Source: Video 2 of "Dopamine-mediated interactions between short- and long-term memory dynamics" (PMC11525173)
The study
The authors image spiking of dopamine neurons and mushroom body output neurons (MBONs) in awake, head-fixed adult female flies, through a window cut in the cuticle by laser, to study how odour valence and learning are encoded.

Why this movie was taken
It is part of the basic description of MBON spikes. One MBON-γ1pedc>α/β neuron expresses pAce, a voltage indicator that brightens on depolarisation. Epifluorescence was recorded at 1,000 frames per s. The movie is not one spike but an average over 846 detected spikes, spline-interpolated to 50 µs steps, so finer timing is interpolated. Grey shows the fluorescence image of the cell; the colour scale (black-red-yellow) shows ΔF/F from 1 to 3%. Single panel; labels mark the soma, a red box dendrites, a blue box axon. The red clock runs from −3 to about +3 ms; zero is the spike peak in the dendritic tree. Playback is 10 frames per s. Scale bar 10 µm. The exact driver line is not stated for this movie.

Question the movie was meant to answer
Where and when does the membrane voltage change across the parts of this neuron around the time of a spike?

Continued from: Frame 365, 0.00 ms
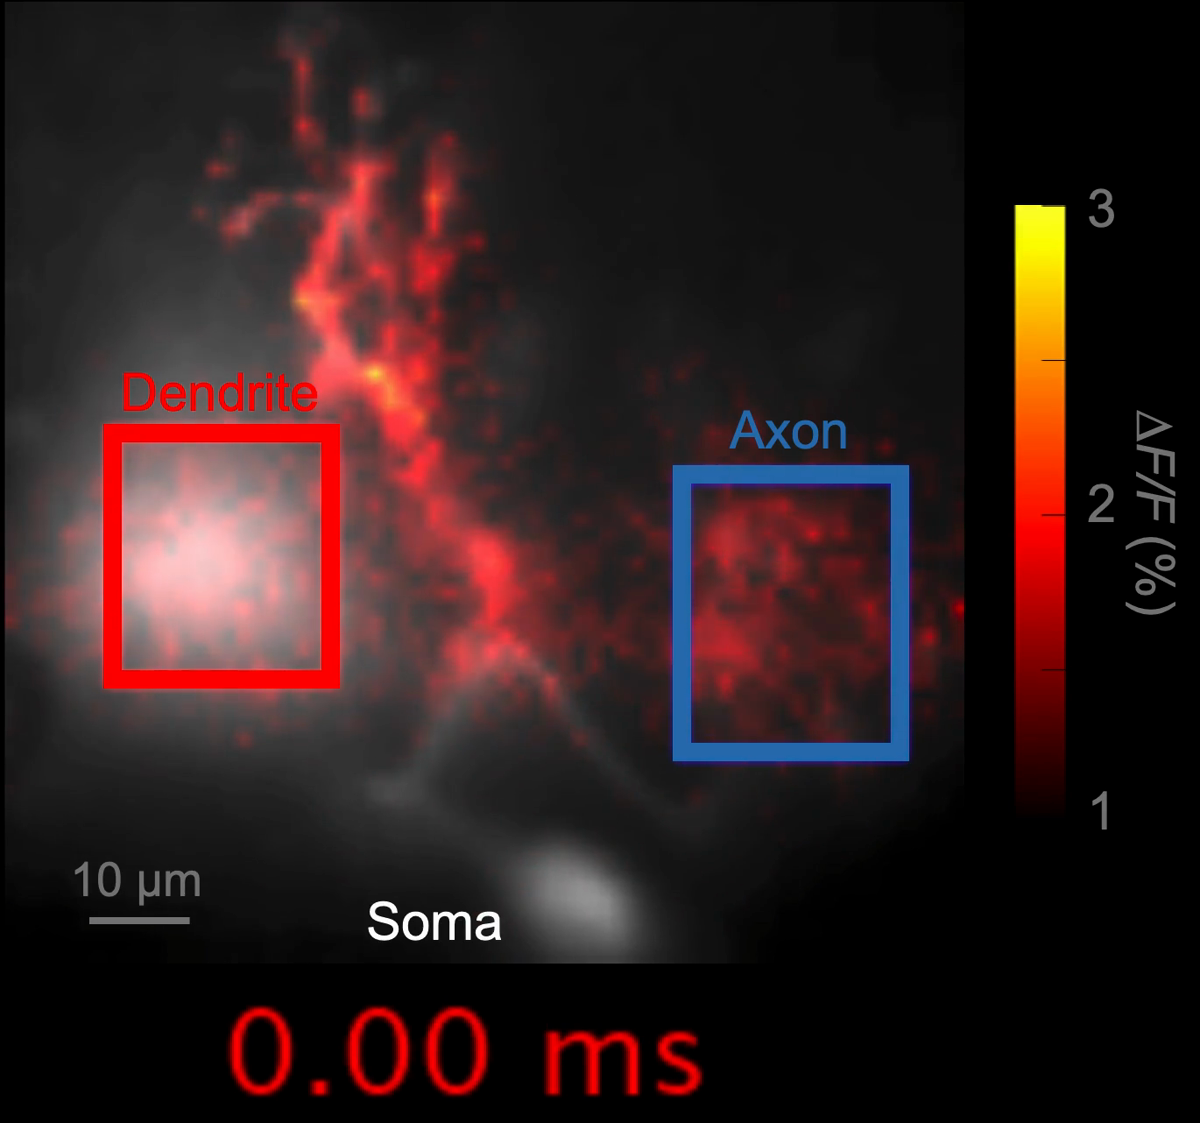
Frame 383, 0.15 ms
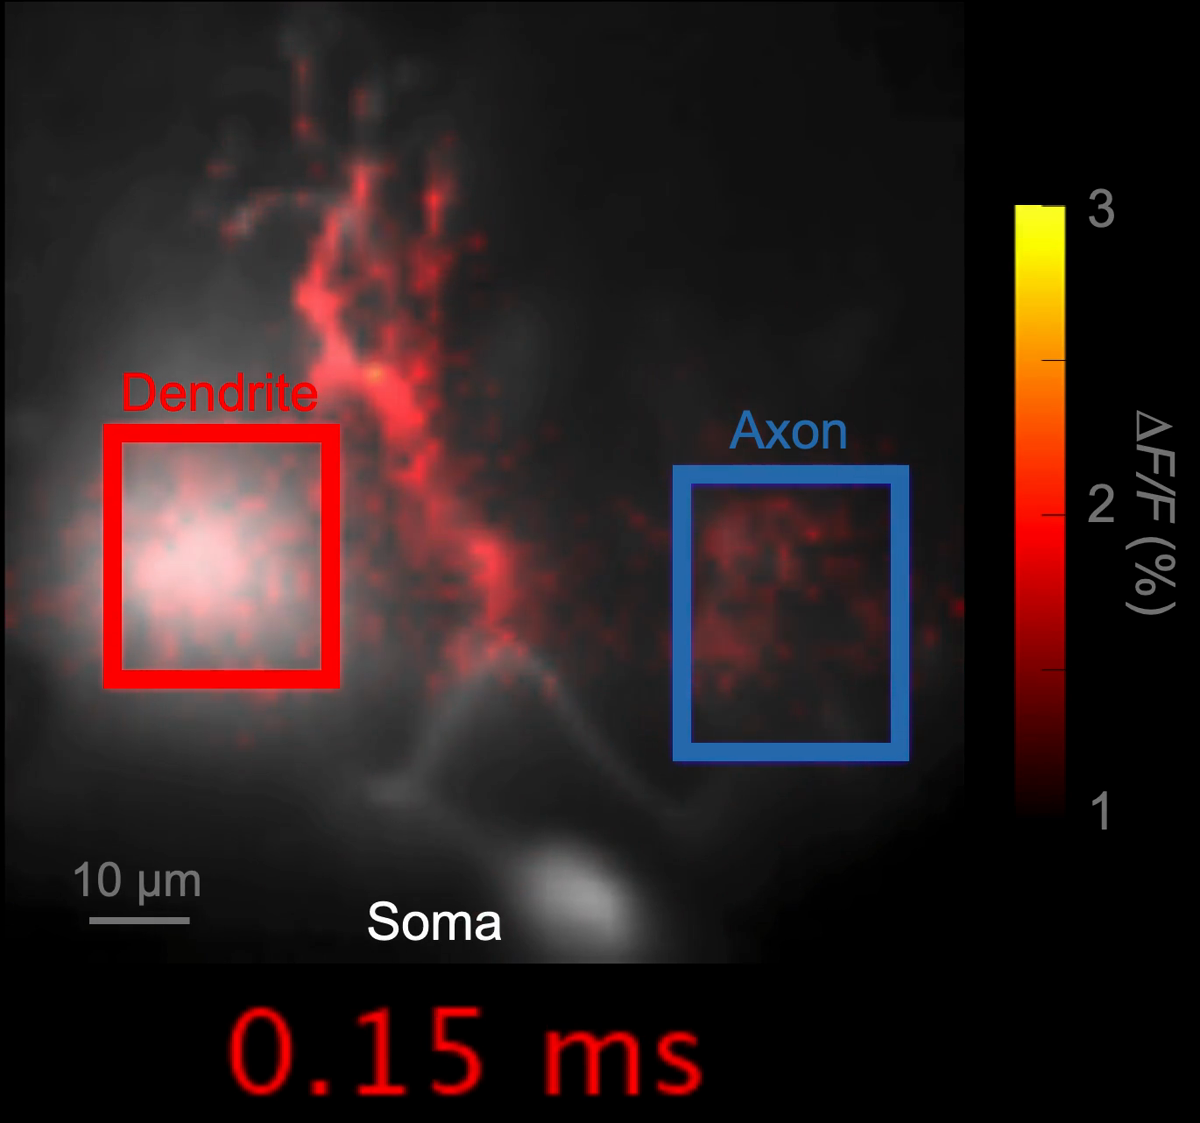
The spike is now repolarising across nearly all the membrane that still shows it, while the dendrites sit on a broad peak. The axonal arbor dims throughout and breaks into weak patches just above 1% ΔF/F. The distant branches keep fading, with their outermost tips near or below threshold, and spots on the upper trunk that exceeded 2% shrink. The tips peaked near −0.45 ms and the trunk below them only near −0.1 ms, so their earlier recovery is not just the loss of a smaller signal. It could mean faster local repolarisation in fine branches, or only that the camera sampled those rows at a different moment.

The dendritic tuft eases slightly, its average falling from about 1.22% to 1.17% ΔF/F, so it has just passed its peak; spike-to-spike timing jitter and interpolation could broaden that peak. As the trunk weakens, its ability to keep charging the dendrites should fall, and current may soon reverse, draining dendritic charge into the neurite. The soma still shows no displayed response.

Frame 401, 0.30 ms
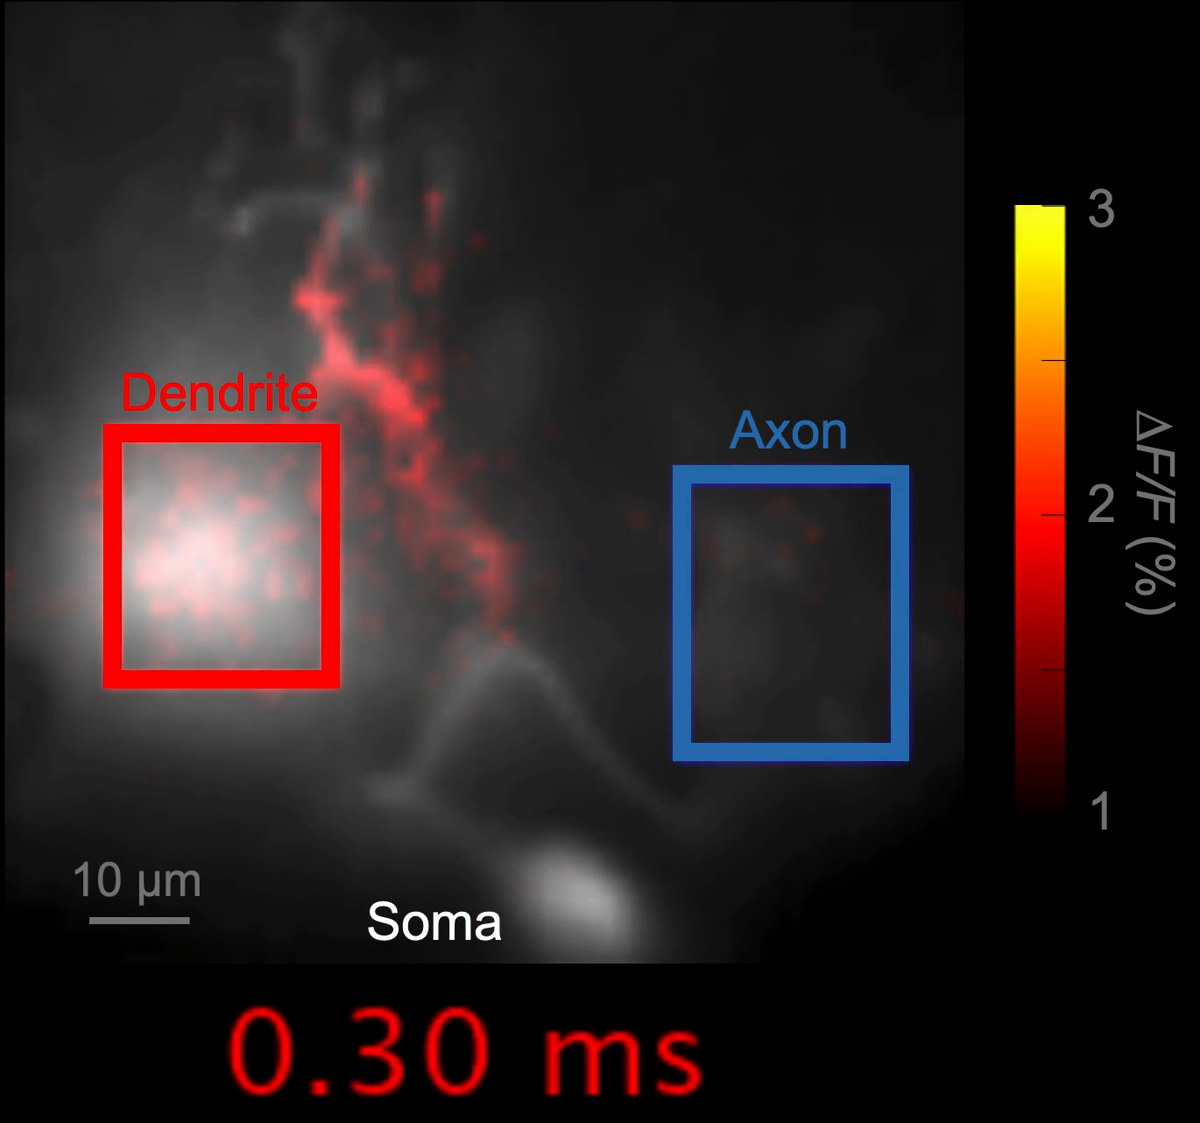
The spike is now ending on the axonal output side, and the dendrites have begun to repolarise. The axonal arbor falls almost entirely below 1% ΔF/F, about 2 ms after depolarisation first appeared at its junction. Fast potassium currents probably end the spike there, limiting how long terminal calcium channels stay open and so keeping GABA release brief. Because only values above 1% are shown, any after-hyperpolarisation would be invisible.

The arch also drops out, leaving the longest-lasting strong signal on the upper trunk, where the distant branches join. Those branches recede further, and the trunk's former 2% spots are gone. The outer branches recover before this stretch although they lie farther from the apparent starting point, so distance alone does not explain its late recovery. Coupling to the late-peaking dendrites, weaker potassium current, or camera row timing could.

The dendritic tuft loses signal at its edges and thins at its centre, which suggests charge is now leaking out or draining into the neurite. Even a small fall would do this, because its peak barely exceeded threshold. The soma still shows no displayed response.

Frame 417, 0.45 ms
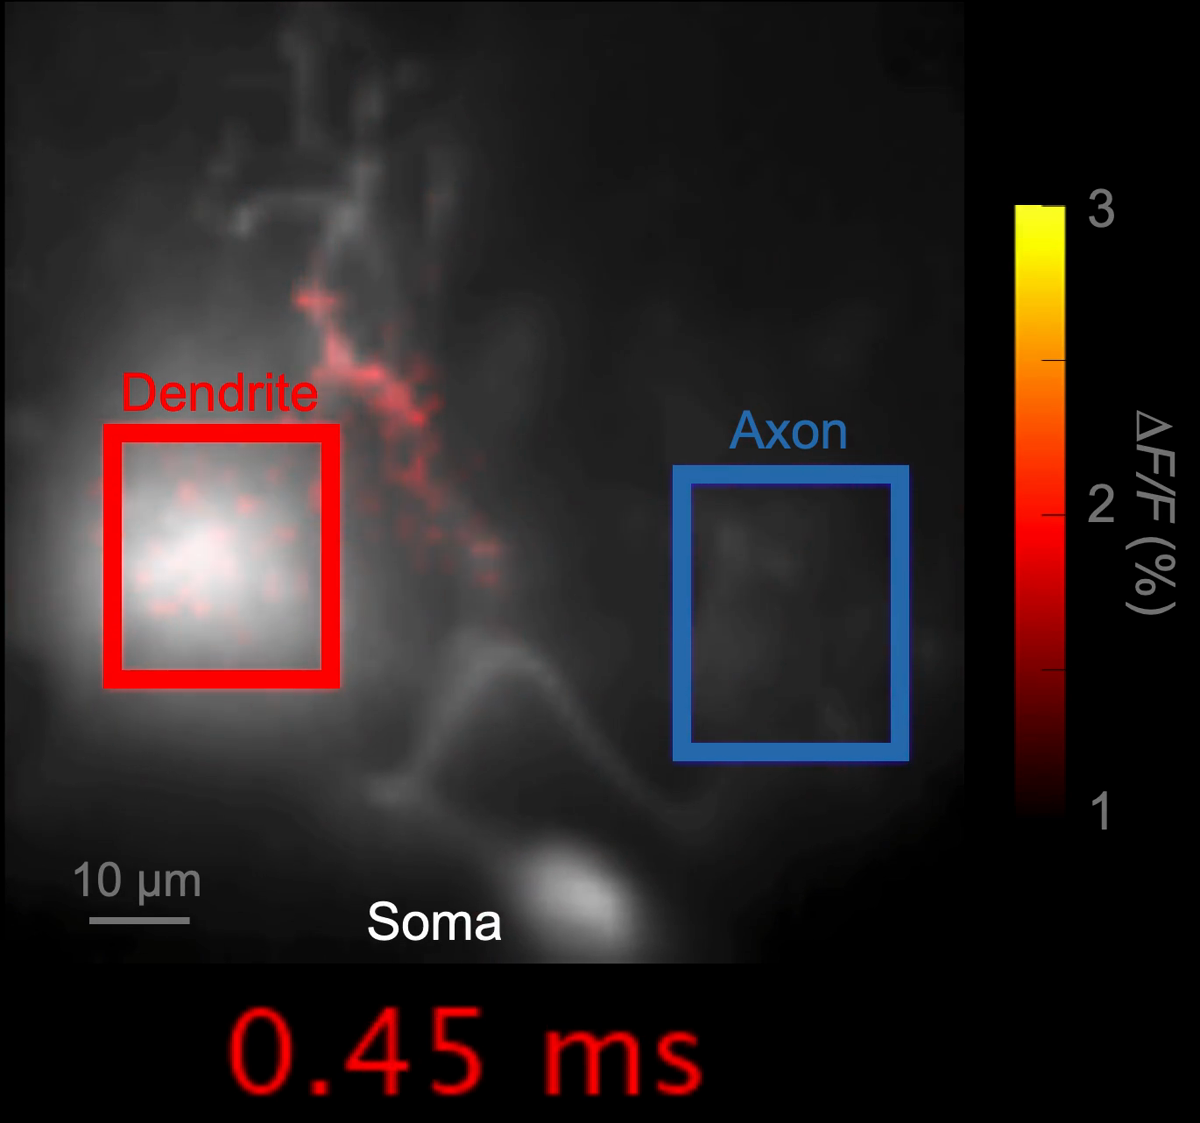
The spike is now draining from the dendrites and from both ends of the path that carried it. The dendritic tuft breaks into a few patches barely above 1% ΔF/F, about 0.45 ms after its peak. It crossed that level about 0.50 ms before the peak, so its displayed rise and fall are nearly symmetrical. The dendrites probably follow the repolarising neurite fairly closely, although a slow tail below 1%, or shaping by the 1 ms sampling, would not show.

The trunk fades from the arch upward while the distant branches lose nearly all displayed signal, so recovery closes in from both ends. Only the upper trunk, where those branches join, stays clearly depolarised. It may repolarise late with the neighbouring dendrites, or simply have started from a larger, less diluted signal. The axonal arbor is now silent on this scale, and the soma still shows no displayed spike.

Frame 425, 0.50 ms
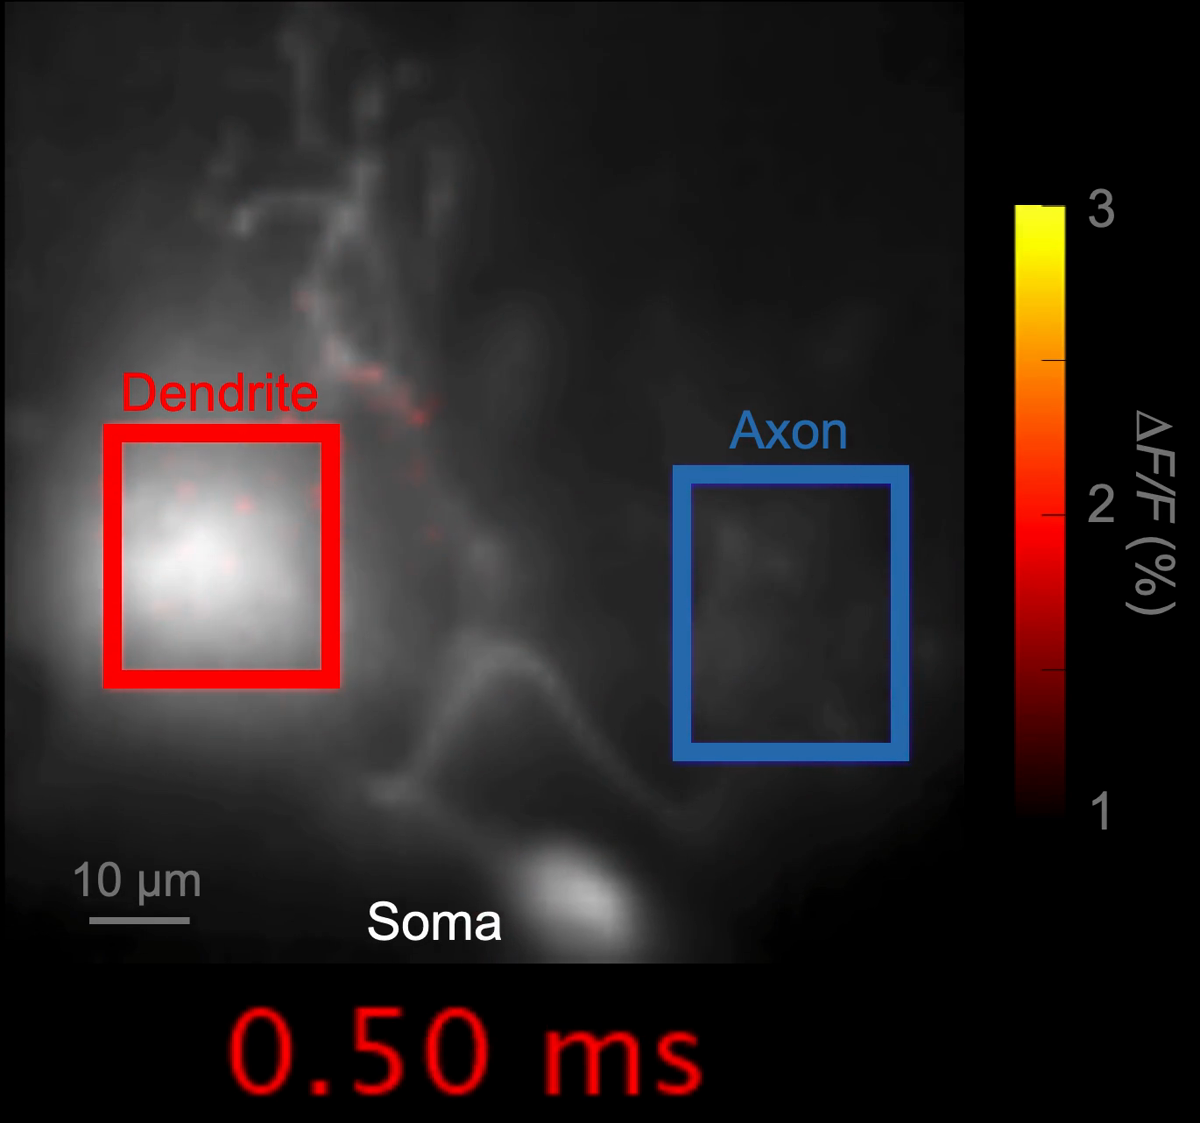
The spike is nearly over on this display: the dendrites and the trunk, the last parts visibly depolarised, repolarise together. The dendritic tuft falls to a few specks barely above 1% ΔF/F, the lower trunk goes almost silent, and only a thin, weakening stretch of upper trunk remains. Their shared decline fits closely coupled membrane being returned toward rest by potassium current and leak, with no sign of a separate, prolonged dendritic spike.

The dendrites have stayed above threshold for about 1 ms, against nearly 2 ms at the axonal junction. This need not mean a briefer dendritic spike, because a small, background-diluted signal clears a fixed threshold only near its peak. The abrupt disappearance within one 50 µs interpolated step likewise reflects threshold crossing, not a sudden voltage collapse.

Sodium channels are probably still recovering from inactivation, leaving the cell briefly refractory, which pAce cannot show. The soma still shows no displayed spike.

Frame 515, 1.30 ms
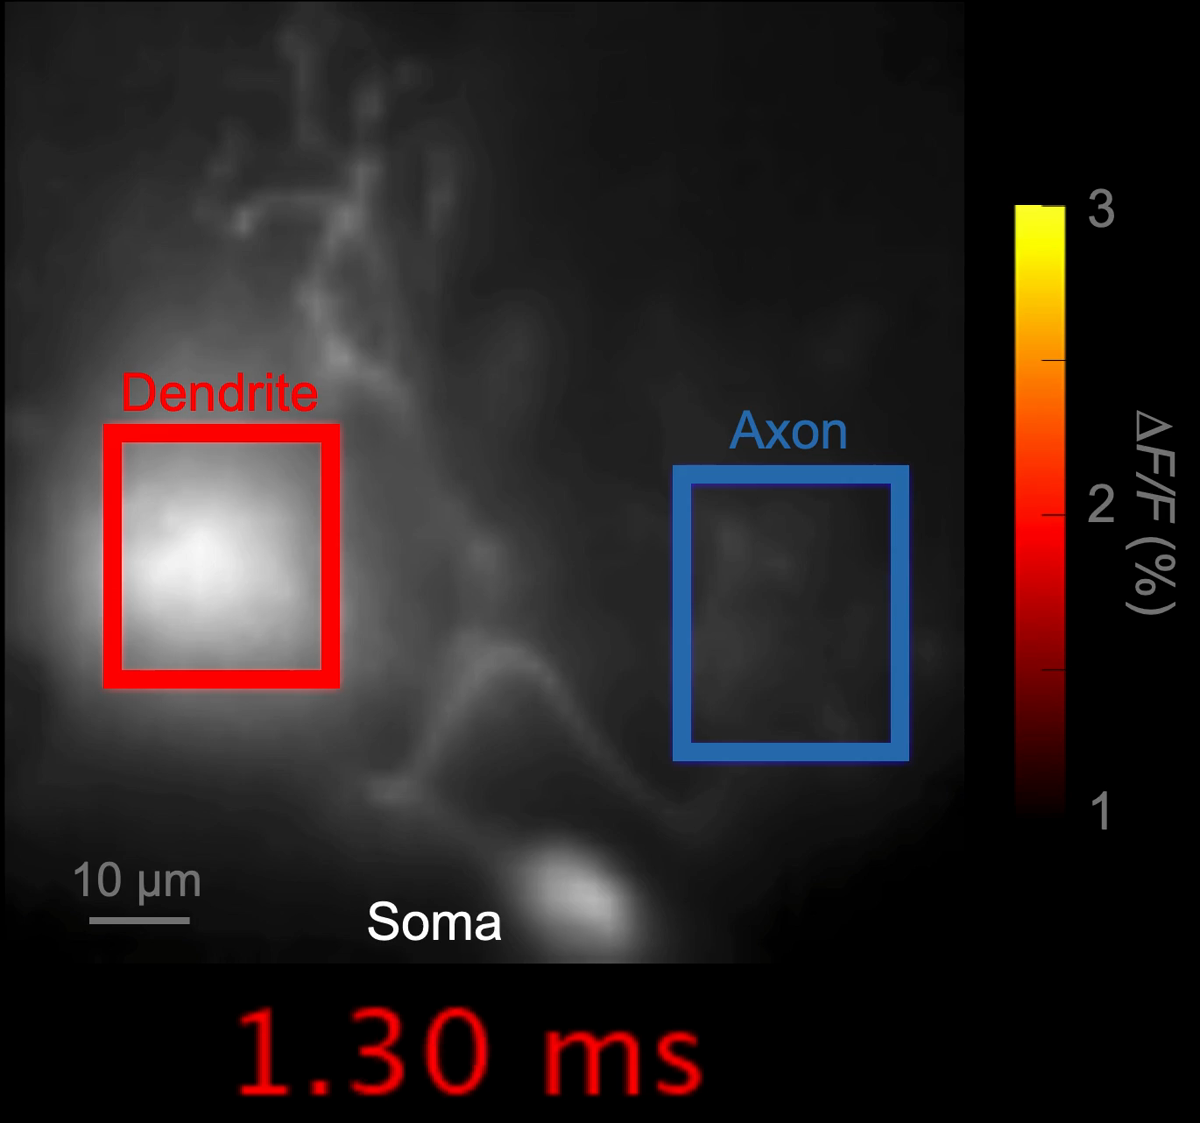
The spike is over on this scale: the last depolarised membrane, in the upper trunk and dendrites, drops below 1% ΔF/F by 0.65 ms, and the whole neuron stays silent through 1.30 ms. From the first signal near the proximal axon at about −1.8 ms, the displayed event spans roughly 2.4 ms across the cell, though 1 ms sampling and averaging probably broaden it.

No compartment shows a late depolarisation above threshold, so nothing here suggests a sustained dendritic plateau or a second spike at a fixed short delay. Potassium current and leak have probably brought the membrane near rest, perhaps slightly below it, but an after-hyperpolarisation cannot be displayed. Nor does the silence prove refractoriness, since following spikes at variable intervals would be diluted in the average.

The soma has not shown a displayed response at any stage, which fits weak invasion of a cell body set apart from the spiking path, without excluding a small signal.

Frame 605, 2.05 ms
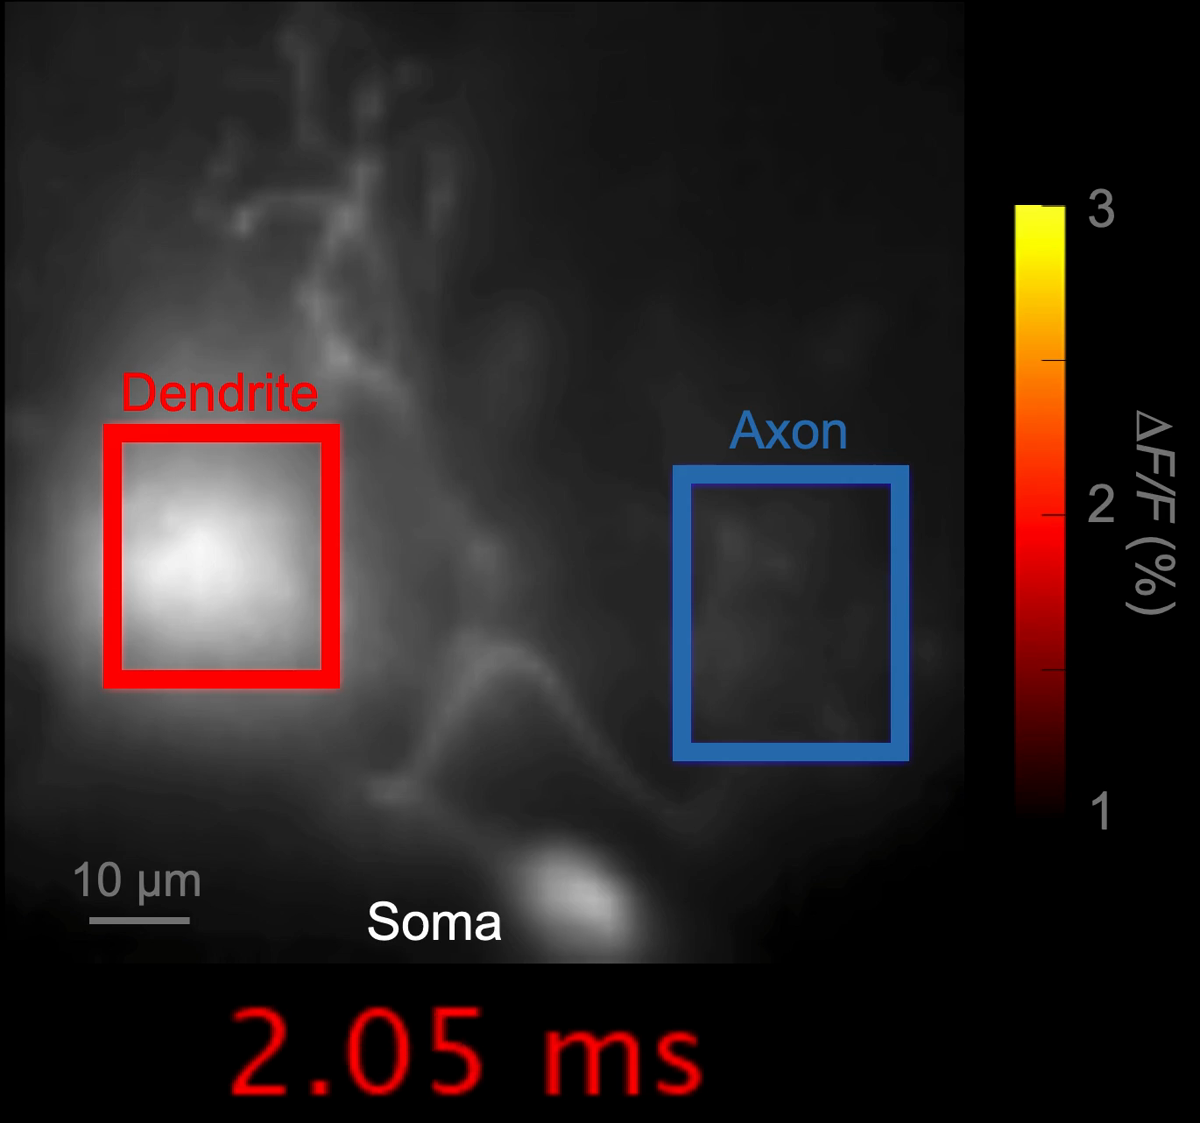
The neuron stays quiet on this scale from 1.30 to 2.05 ms: dendrites, trunk, neurite, axonal arbor and soma all remain below 1% ΔF/F, so the spike leaves no displayed after-depolarisation in any compartment.

The added silence bears most on the soma. A cell body charged slowly through a thin neurite should peak late, yet none appears even 2 ms after the dendritic peak and about 3 ms after the axonal one. A delayed somatic response above threshold is therefore unlikely over this window, leaving strong attenuation, dilution by out-of-focus fluorescence, or both as the likelier explanations. Underneath, sodium channels are probably recovering from inactivation while potassium conductance declines, restoring the axon's ability to fire again, but neither process is visible here.

